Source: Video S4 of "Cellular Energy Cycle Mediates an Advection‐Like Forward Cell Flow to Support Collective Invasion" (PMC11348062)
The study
The authors embed spheroids of MDA-MB-231 human breast cancer cells in 3D collagen I (4.5 mg/mL unless otherwise stated), let them invade as multicellular strands for 2-3 days, and ask how cell cycle phase, cellular energy and migration are related.

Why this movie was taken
It follows cells of known cell cycle phase along one strand, with no drug treatment mentioned. Cells express the Fucci4 cell cycle indicator. White nuclei are G1(0)/S; magenta nuclei are G2/M, with M cells recognised by condensed chromosomes. Some nuclei also look cyan, a colour the legend does not explain. Fluorescence is overlaid on bright field in a single panel. Confocal, probably a 20x lens with 3 µm Z-steps; 43 frames, 20 min apart, with a printed clock from 0 to 840 min. Scale bar 50 µm. Which end of the strand is the tip is not labelled.

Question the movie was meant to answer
How do nuclei in the different cell cycle phases move along the strand over time, relative to its tip?

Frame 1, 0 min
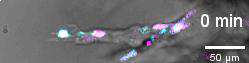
An invasive strand of MDA-MB-231 breast cancer cells has pushed into dense collagen I. The tip cell normally pulls on fibres and, often with protease help, opens a track, while followers move along it and can exchange places with the leader. That work costs energy, and so do growth and division. The movie therefore asks whether a cell's cycle phase affects where its nucleus sits and how it moves along the strand. In Fucci4, the SLBP-based reporter is known to be lost as S phase ends, while the histone H1 reporter stays on chromatin. Double-positive nuclei therefore read as G1(0)/S and histone-dominated ones as G2/M.

The tip is probably the tapered end lying in clear gel, with the spheroid toward the darker mass opposite. A G1(0)/S nucleus leads, with thin processes just ahead of it. About 45 µm behind lies an elongated, histone-rich nucleus, probably G2, although its mixed signal leaves the phase uncertain. A stretch with outlined cell bodies but little nuclear signal follows, then a crowded rear of mixed phases. One small, compact, histone-rich body there could be condensed mitotic chromatin or a dying nucleus. A single frame shows this order, not whether phase determines it.

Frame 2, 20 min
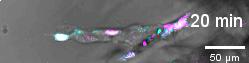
The follower with the probable G2 nucleus is carrying it back toward the spheroid while a G1(0)/S nucleus stays frontmost. The G2-type nucleus shifts about 16 µm rearward in 20 min, widening the gap to the front nucleus from about 45 to 63 µm. A dim histone-marked nucleus between them stays nearly in place, so this is not the whole strand retracting. The moving nucleus also flattens along the strand's edge, as if squeezing past neighbours. Cells probably slide back along the opened track, though the nucleus may be moving within a long cell whose ends are unclear.

The front G1(0)/S nucleus gains only a few micrometres and lengthens along the strand, consistent with pulling or confinement in dense collagen. A granular cell body bulges beside it, so whether this nucleus belongs to the tip cell is not settled. Farther back, a histone-rich nucleus also appears to move rearward and crowd against its neighbour. The compact body looks smaller and shows no separating chromatin, leaving mitosis versus death unresolved. One interval cannot tie direction to phase.

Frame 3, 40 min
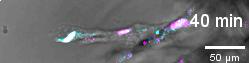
The frontmost G1(0)/S nucleus now reverses too, so rearward movement is not confined to the probable G2 follower. The bulk of this nucleus shifts about 10 µm back while a thin forward extension stays near its old position, making an S-shaped, tapered profile. The nucleus is probably bending through a tight space as cytoskeletal forces draw it back. A granular cell body now lies beside and ahead of it, so either the tip cell is moving its nucleus rearward or this cell is slipping back alongside a separate tip cell.

The probable G2 follower nucleus continues toward the spheroid by about 15 µm, much as in the previous interval, and remains slender and tilted along the strand edge. Its steady run suggests directed sliding or transport within a long cell, while the dim histone-marked nucleus between the two again moves little. The gap between them widens only slightly, to about 68 µm.

The compact histone-rich body persists without separating, so mitosis remains unproven.

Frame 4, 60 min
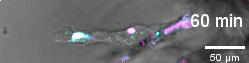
A granular cell body keeps its front at the tip while the G1(0)/S nucleus behind it moves rearward. The nucleus travels about 10-13 µm, and its front edge retreats nearly 20 µm as the thin forward extension is drawn in. Two readings fit: the tip cell is repositioning its own nucleus by actomyosin or microtubule motors, or a G1(0)/S follower is sliding back past a tip cell whose own nucleus is dim or out of focus. Either way, the strand's front is not withdrawing with this nucleus. The S-bend has relaxed into a broader profile tapering rearward, as expected of a deformable nucleus leaving a tight spot.

The probable G2 follower nucleus slows to about 9 µm and becomes shorter and rounder, perhaps because the strand widens there. Rounding alone does not show mitotic entry. The gap to the front nucleus now stays near 65-68 µm.

Near the spheroid, histone-rich nuclear material thins and extends several micrometres toward the tip, so G2/M-type nuclei are not all shifting rearward; overlapping nuclei could contribute.

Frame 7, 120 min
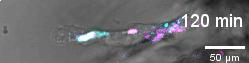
The strand's cells are now moving their nuclei past one another in both directions. The probable G2 follower nucleus goes another 7 µm rearward by 80 min, pauses, then turns back about 4 µm toward the tip by 120 min. Its cell outline bulges around it during the pause and is flat again after the turn, so the earlier rounding looks like a passing shape change rather than mitotic entry.

The G1(0)/S nucleus keeps drifting rearward, but more slowly, about 9-12 µm in the hour, while a granular cell body still fills the tip well ahead of it. The nucleus elongates, and a thin extension trails it. That extension carries strong SLBP signal but almost no histone signal, so it is probably reporter in the cell's cytoplasm rather than a drawn-out part of the nucleus.

Near the spheroid, the long histone-rich streak resolves into at least two nuclei. The front one slides roughly 15 µm toward the tip, mostly after 80 min. Cells of G2/M type therefore move both ways. The compact body dims and blurs without dividing, which weakens the case for mitosis.

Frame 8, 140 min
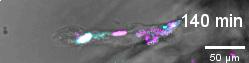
The follower cell now drives its probable G2 nucleus hard toward the tip, turning the small reversal seen by 120 min into a real run. The nucleus advances about 16 µm in 20 min, as fast as its earlier rearward slide, and stretches from roughly 13 to 19 µm along the strand. That shape suggests it is being pulled through a narrow passage, probably by actomyosin or microtubule motors, and its smooth outline gives no sign of mitosis.

The G1(0)/S nucleus has stopped drifting rearward and is shorter and plumper, while the granular tip ahead of it holds position and looks rounder. The gap between the two nuclei closes from about 57 to 44 µm, near its starting value. The histone-poor, SLBP-marked extension behind the G1(0)/S nucleus becomes patchy, as cytoplasm of that cell would if it were being squeezed.

Nearer the spheroid, the front of the histone-rich group also moves about 10 µm tipward, though overlap blurs individual nuclei. One probable G2 nucleus has now travelled both ways without an evident phase change, so phase alone does not set direction.

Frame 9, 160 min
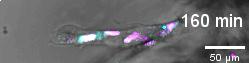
The strand's followers move tipward toward a G1(0)/S nucleus that slips slightly back. The probable G2 nucleus advances another 9 µm or so, slower than its last run but still slender along the strand's edge. The G1(0)/S nucleus lies about 4 µm farther back and turns to align with the strand, so the gap falls from about 44 to 30 µm. The SLBP-marked, histone-poor material between them is now compressed, which fits the rear cytoplasm of the G1(0)/S cell being squeezed by the arriving neighbour.

Behind them, a histone-rich nucleus emerges from the crowd as a long, bent body, its front some 15 µm farther tipward, while another stays lower and behind. Cells probably pull these nuclei through the confined track one by one with actomyosin, though refocusing could sharpen their outlines. The rearmost nuclei barely move, so the strand is not shifting as a block.

The rounded tip holds its place and now contains a faint histone-marked spot of its own, so a separate cell probably occupies the front.

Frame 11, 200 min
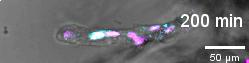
A cell with its own histone-rich nucleus occupies the tip, so the leader is probably in G2/M and the G1(0)/S cell is a follower sliding behind it. The faint nucleus in the front bulb moves about 10-13 µm toward the tip by 180 min, then returns by roughly 8 µm and becomes brighter and fuller by 200 min, partly perhaps as it comes into focus. When this cell reached the front is unclear, because its nucleus was too dim to follow earlier.

The tip edge also pulls back roughly 10 µm after 180 min and becomes smoothly rounded, as if adhesions had released and the cortex contracted. The leader may be rounding for mitosis, but interphase cells that lose adhesion are known to round in a similar way (PMC10165398), and its diffuse nucleus shows no clear condensation.

The G1(0)/S nucleus holds still, then slips about 11-14 µm rearward until it meets the nearly stationary probable G2 nucleus. Behind them, the bent histone-rich nucleus stops advancing, reverses its tilt and shifts rearward, probably as neighbours and the confined track deform it.

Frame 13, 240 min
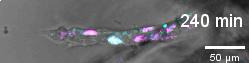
The two followers have exchanged places. The probable G2 nucleus passes the G1(0)/S nucleus and now lies about 30 µm ahead of it. They overlap too closely to separate at 220 min, then emerge with distinct reporter signatures, so they slid past each other rather than merging. The G2-type nucleus gains about 28 µm tipward over 40 min, while the G1(0)/S nucleus moves about 22 µm rearward. They separate along opposite sides of the strand, and the G1(0)/S nucleus becomes shorter and broader. Two cells are probably crawling past one another in a shared track, though their boundaries are unclear.

The leader, meanwhile, loses its rounded front, tapers and sends thin processes into the collagen, its edge recovering about 9 µm. Rounding was therefore probably a pause between protrusive phases. The faint nuclear signal near the tip becomes two patches, either parts of one nucleus or two dim nuclei, but without visible condensation this does not establish division.

Behind, the bent histone-rich nucleus straightens into an oval and drifts slightly rearward. A separate nucleus carrying both reporters creeps about 8 µm tipward along the strand's opposite edge.

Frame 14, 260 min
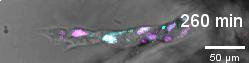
The probable G2 follower keeps running tipward, closing on the leader. Its nucleus advances about 13 µm, roughly as fast as its earlier runs, and becomes slightly plumper with a tapered rear. That shape fits pulling from the front, probably by actomyosin, and its smooth outline again argues against mitosis. It now covers the rear of the two faint patches near the tip, while the front patch stays nearly in place, so the follower may be passing another dim nucleus just behind the leader's.

The G1(0)/S nucleus stops retreating and turns about 6 µm tipward, so it too moves both ways. The G2-type nucleus is faster, and their gap widens from about 31 to 38 µm. A thin streak trails the G1(0)/S nucleus with SLBP but almost no histone signal, so it is probably cytoplasm of that cell drawn out along the strand edge, not chromatin.

The leader reaches farther into the collagen, extending fine processes ahead and a side branch, which supports renewed protrusion. Near the spheroid, histone-rich nuclei rearrange too much to follow individually.

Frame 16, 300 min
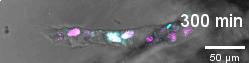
The followers are bunching in the middle of the strand as another cell comes up from behind. Its nucleus is not the bent histone-rich one, which stays behind and fades, but the double-reporter nucleus that had been creeping along the opposite strand edge. It now runs about 10 µm tipward per 20 min and ends against the G1(0)/S nucleus. That nucleus slips back some 5 µm, tilting and then broadening, so the contact comes mainly from the newcomer. A second exchange of places may be starting. The newcomer's SLBP signal is nearly as strong as its histone signal, so G1(0)/S is at least as likely as G2.

Ahead, the first probable G2 nucleus gains about 7 µm by 280 min, then stalls and plumps up, probably as pulling force eases. A faint nucleus reappears behind it while the front patch remains ahead. The two faint patches near the tip were therefore probably separate nuclei, with only the rear one passed.

The leader gains no clear ground, and its side branch becomes less distinct. Near the spheroid, a compact histone-rich nucleus seems to move tipward, but crowding makes its identity and phase uncertain.

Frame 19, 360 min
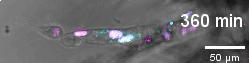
The second exchange of places completes: the newcomer cell carries its mixed-signal nucleus past the G1(0)/S nucleus, now about 13 µm behind. Each nucleus moves roughly 15 µm, in opposite directions. The G1(0)/S nucleus covers over half its distance by 320 min, and the newcomer surges mainly between 320 and 340 min. They overlap along opposite sides of the strand and separate with their signatures intact. The newcomer's nucleus then swells from slender to plump, probably as lateral compression eases.

The first probable G2 nucleus holds until 320 min, then slides about 9 µm rearward and becomes slender, so it again moves both ways.

The leader's histone-rich nucleus edges 4-5 µm tipward within a cell body that rounds up sharply while thin processes persist ahead. That could be early mitotic rounding with retained adhesions, but an earlier rounding reversed, and its speckled chromatin shows neither clear condensation nor separation. Just behind it, a second rounded body about 15 µm across bulges from the strand's edge beside the G2-type nucleus. It has no nuclear signal, so it may be a large bleb or part of a cell whose nucleus is out of focus.

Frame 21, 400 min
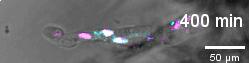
The G1(0)/S cell can also travel tipward briskly: its nucleus slips about 3 µm rearward by 380 min, then reverses and advances roughly 9-11 µm by 400 min, comparable to some G2-type runs. The newcomer advances more steadily, about 5 µm per interval, while the first probable G2 nucleus slides some 5 µm rearward, so the followers bunch again. The SLBP-dominated material between them is squeezed. Local cytoskeletal pulling and crowding probably drive these opposing movements.

The newcomer's nucleus becomes smaller and evenly double-positive, continuing a rise in SLBP relative to histone signal as it advanced. It therefore reads as G1(0)/S rather than G2, though focus, saturation or overlap could contribute.

The leader stays tapered with fine processes at 380 min, then loses them by 400 min and forms a smooth oval, while the rounded body behind it persists. The leader's nucleus, after a small forward shift, moves about 5 µm rearward and dims without clear condensation. This again favours a protrusion-retraction cycle over mitotic rounding, though division isn't excluded.

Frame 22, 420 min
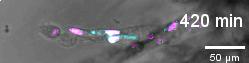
The G1(0)/S follower keeps moving tipward, making a second brisk run of about 9 µm. It draws level with the double-positive newcomer, which slips back some 6 µm, so their nuclei now lie side by side and flatten against each other. Their earlier exchange of places may be reversing, but contact alone does not show a pass. Behind them, a slender streak with strong SLBP but very little histone signal becomes distinct where there was only haze. It is probably cytoplasm of one of these cells drawn out in a narrow track rather than a nucleus, although refocusing could also reveal it.

The first probable G2 nucleus turns from rearward sliding to a tipward run of about 10 µm, stretching from roughly 16 to 18 µm. Actomyosin probably pulls it through a tight passage again, and the SLBP-marked material behind it trails out. G1(0)/S and G2-type nuclei therefore advance at similar speeds here.

The leader loses its smooth oval shape, tapers and regrows fine processes, while its nucleus edges about 3 µm forward. Another rounding has reversed without visible division, strengthening the protrusion-retraction reading.

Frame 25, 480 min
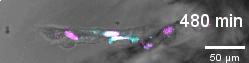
The probable G2 follower nears the leader and then stalls, while two cells behind squeeze together. Its nucleus runs about 9 µm tipward by 440 min, narrowing its distance to the leader's nucleus from about 26 to 14 µm, then slips back some 2 µm and tilts. Crowding behind the leader probably stops it, since the leader's dim nucleus barely moves and no pass occurs. The leader retracts and rounds at 440 min, then regrows a tapered front by 480 min, again without visible division.

The hinted reversal of the earlier exchange does not complete: the double-positive newcomer holds a slight lead. The G1(0)/S nucleus bends and thins against it until its histone-marked core is a strip about 20 µm long. SLBP-only material extends from both ends of that core, making a composite nearly 40 µm long. This is probably one squeezed nucleus inside its own SLBP-bearing cytoplasm, though focus hides the cell's borders.

Near the spheroid, a histone-rich nucleus moves steadily about 15 µm tipward and another about 6 µm, so the rear is feeding G2/M-type cells forward.

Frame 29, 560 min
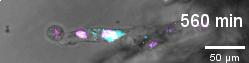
The leader now rounds completely, and this time mitosis is the better explanation, though it isn't proven. It first sends a long, thin process into the collagen by 500-520 min, pulls it back by 540 min, and by 560 min becomes a nearly perfect sphere about 20 µm across. Its histone-marked chromatin gathers into a central, irregular star, suggesting condensation without separation. In mitosis, adhesion loss and cortical actomyosin tension typically produce such rounding (PMC7423972). A deeper reversible contraction, or early death, remains possible. The rounded body that bulged beside the strand behind the leader flattens over the same period.

The probable G2 follower slides about 12 µm rearward, opening the gap to the leader's nucleus from about 18 to 32 µm. The next followers slip rearward until 520 min, then turn tipward. The double-positive newcomer regains about 11 µm, and the G1(0)/S nucleus about 20 µm, pressing into it as a broad cluster.

The thinned G1(0)/S nucleus recoils by 520 min into a compact double-positive body with SLBP-only material beside it, as an elastic nucleus would when the squeeze is released. The rear histone-rich nuclei no longer advance.

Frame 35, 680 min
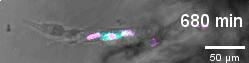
The leader divides at the tip, confirming the mitotic reading at 560 min: it was in G2 and then M while leading. Its histone-marked chromatin tightens by 580 min into a bar across the strand, a probable metaphase plate, and by 600 min two small round cells lie one behind the other along the strand. That axis fits other work in 3D collagen, where elongated cells of this line divide along their long axis (PMC4872764). The daughters look irregular by 620 min, then respread. Between 660 and 680 min the front daughter, probably, extends a thin process about 25 µm into the collagen, though its body hardly advances. Their histone signal becomes too dim to show phase.

As the leader splits, the probable G2 follower nucleus slides about 22 µm rearward from 580 to 620 min, regains about 5 µm, then holds, lengthening. The rear daughter may push it back, but it was already drifting rearward.

The cluster behind sorts into single file by about 660 min. The front nucleus has SLBP-only material on both sides, as the G1(0)/S cell has had since early on, while the rear nucleus has little, like the newcomer. The newcomer has therefore probably slid back roughly 20 µm along the strand edge, letting the G1(0)/S cell overtake it.

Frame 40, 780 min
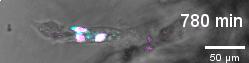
The followers now stream tipward together and catch up with the newly divided cells. The probable G2 nucleus advances about 16 µm, mostly early, and stops near 740 min, perhaps blocked by the daughters ahead. The two nuclei behind it gain roughly 40 and 35 µm, mainly after 720 min. The rearmost, probably the newcomer, looks clearly double-positive, as in G1(0)/S, so G2-type nuclei are not the faster ones here.

The middle nucleus, probably that of the original G1(0)/S cell, slows until 760 min, then surges about 15 µm to lie beside the G2-type nucleus, which shortens. Another exchange may be starting. SLBP-only material travels with it on both sides and now reaches ahead of it, supporting cytoplasm of the same cell. Confinement may have ruptured its nuclear envelope and leaked reporter, but that is a guess.

The front daughter retracts its process by 700 min, regrows it by 760, then shortens it again, gaining only a few micrometres. The histone-rich material near the spheroid stays behind, so the whole strand is not shifting.

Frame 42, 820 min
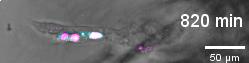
A follower cell completes the exchange hinted at by 780 min and starts to slide alongside the divided cells at the tip. The nucleus flanked by SLBP-only material, probably the original G1(0)/S one, surges about 15 µm tipward by 800 min, passing the probable G2 nucleus, which gains only about 5 µm. By 820 min the front nucleus has gained only a few micrometres more and crossed to the opposite side, while the daughters thin out along the other edge. Two cells are probably sharing the narrow track, though the touching nuclei could instead have swapped order again.

Both front nuclei now look histone-dominated. Even if they swapped order, the cell that carried SLBP has lost most of it, and the SLBP-only signal across the strand has fallen by more than half since 720 min. The double-positive nucleus just behind keeps its SLBP, so a general loss of focus is unlikely. The cell that passed has therefore probably ended S phase and entered G2 near the tip, although a local focus change remains possible. The double-positive nucleus advances about 8 µm, then slips back about 2 µm.

The tip briefly extends about 7 µm, then retracts, so the followers' advance is not matched by net invasion. A histone-rich nucleus near the spheroid brightens and seems to shift about 10 µm tipward, though its identity is uncertain.

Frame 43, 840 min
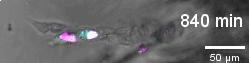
The followers pack tightly behind the divided cells instead of completing another pass. The two histone-rich nuclei press together or overlap as one continuous body, with its rear edge about 5 µm farther tipward and its front almost unmoved. Their order stays unresolved, so I can't tell which is the original G2-type cell, but both remain histone-dominated, which strengthens the case that the former G1(0)/S cell has lost SLBP and entered G2. The double-positive G1(0)/S-type nucleus, probably the newcomer's, turns tipward again by about 4-5 µm and shortens from about 17 to 14 µm, probably as it is pushed or pulled against the cell ahead. SLBP-only material now abuts this nucleus and probably belongs to its cell.

The tip daughters keep a thin process reaching about 5 µm farther into the collagen, but their body does not clearly advance.

Over the whole movie, G1(0)/S and G2-type nuclei moved both ways and exchanged places, covering about 6 and 7 µm per 20 min in the first seven hours, while the leader divided at the tip. Phase alone did not set direction at any moment, and local crowding and pulling probably matter more over short times. Over the full record, though, histone-dominated nuclei came to lie nearest the tip.

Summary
This strand of breast cancer cells invades by protruding at its tip while followers move both ways along a shared track in dense collagen, probably pulled by actomyosin and squeezed by neighbours. Early on, the frontmost bright nucleus, in G1(0)/S, slips rearward behind a granular tip cell, while a probable G2 nucleus slides back, then runs tipward. They overlap at 220 min and have swapped order by 240 min. A second, double-positive nucleus passes the G1(0)/S nucleus by 360 min and probably falls behind it again by 640 min. The tip cell, whose dim nucleus is histone-rich, repeatedly extends and rounds up, becomes spherical at 560 min, shows a probable metaphase bar at 580 and forms two daughters by 600. These respread, and one protrudes at 680 min. Followers stream tipward mainly from 720 to 780 min. At 800-840 min the cell that carried the G1(0)/S signature probably reaches the front of the followers and loses SLBP signal, as if entering G2. The tip edge ends roughly 25 µm farther out, a modest net gain despite much reshuffling.

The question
The movie answers partly. G1(0)/S and probable G2 nuclei both move tipward and rearward at similar short-term speeds, roughly 6 and 7 µm per 20 min, but their order changes. At 0 min a G1(0)/S nucleus is the frontmost bright one. From 240 min a histone-rich nucleus lies ahead of it, and the order is again histone-dominated in front, double-positive behind, at 480 and 840 min. The probable G2 nucleus ends about 30-40 µm tipward of its start. If reporter signatures identify it correctly, the original G1(0)/S nucleus falls back about 80 µm by 380 min and then returns to near its starting place, where it turns histone-dominated. The double-positive newcomer ends about 80 µm tipward of where it was at 200 min, so G1(0)/S-type cells also advance. The tip cell enters M and divides at the front (560-600 min). This fits G2/M cells lying nearest the tip, but identities blur when nuclei overlap, and one strand cannot show that phase causes position.

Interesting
1. Followers pass one another in a narrow track (220-240, 340-360 and probably 600-640 min) and their nuclei deform, one thinning to a strip about 20 µm long and recovering within 40 min. Nuclear softness or weak cell-cell adhesion may set who gets past. I am fairly sure of the first pass, less of the others. Membrane labels with lamin A or cadherin perturbation would test this.

2. The tip cell divides in place and a daughter resumes protruding about 80 min after separation, so the front may not need a replacement leader. I am confident of division, less of which daughter protrudes. Membrane and chromatin labels would follow inheritance of the tip, and arresting leaders before M would show whether followers take over.

3. SLBP signal without histone signal flanks the G1(0)/S nucleus for hours, so some reporter probably sits in the cytoplasm. It may simply overflow in a strong expresser, or leak from a nucleus damaged by squeezing. A nuclear-import reporter or a rupture sensor would tell these apart.

4. A particle ahead of the tip shifts about 5 µm toward the strand, mostly after 240 min. The leader may be pulling collagen inward even when its edge stalls. I am unsure: a fainter speck beside the strand stays put until about 600 min and then shifts the same way, so late drift could contribute. Embedded beads with traction analysis, with and without myosin inhibition, would tell.

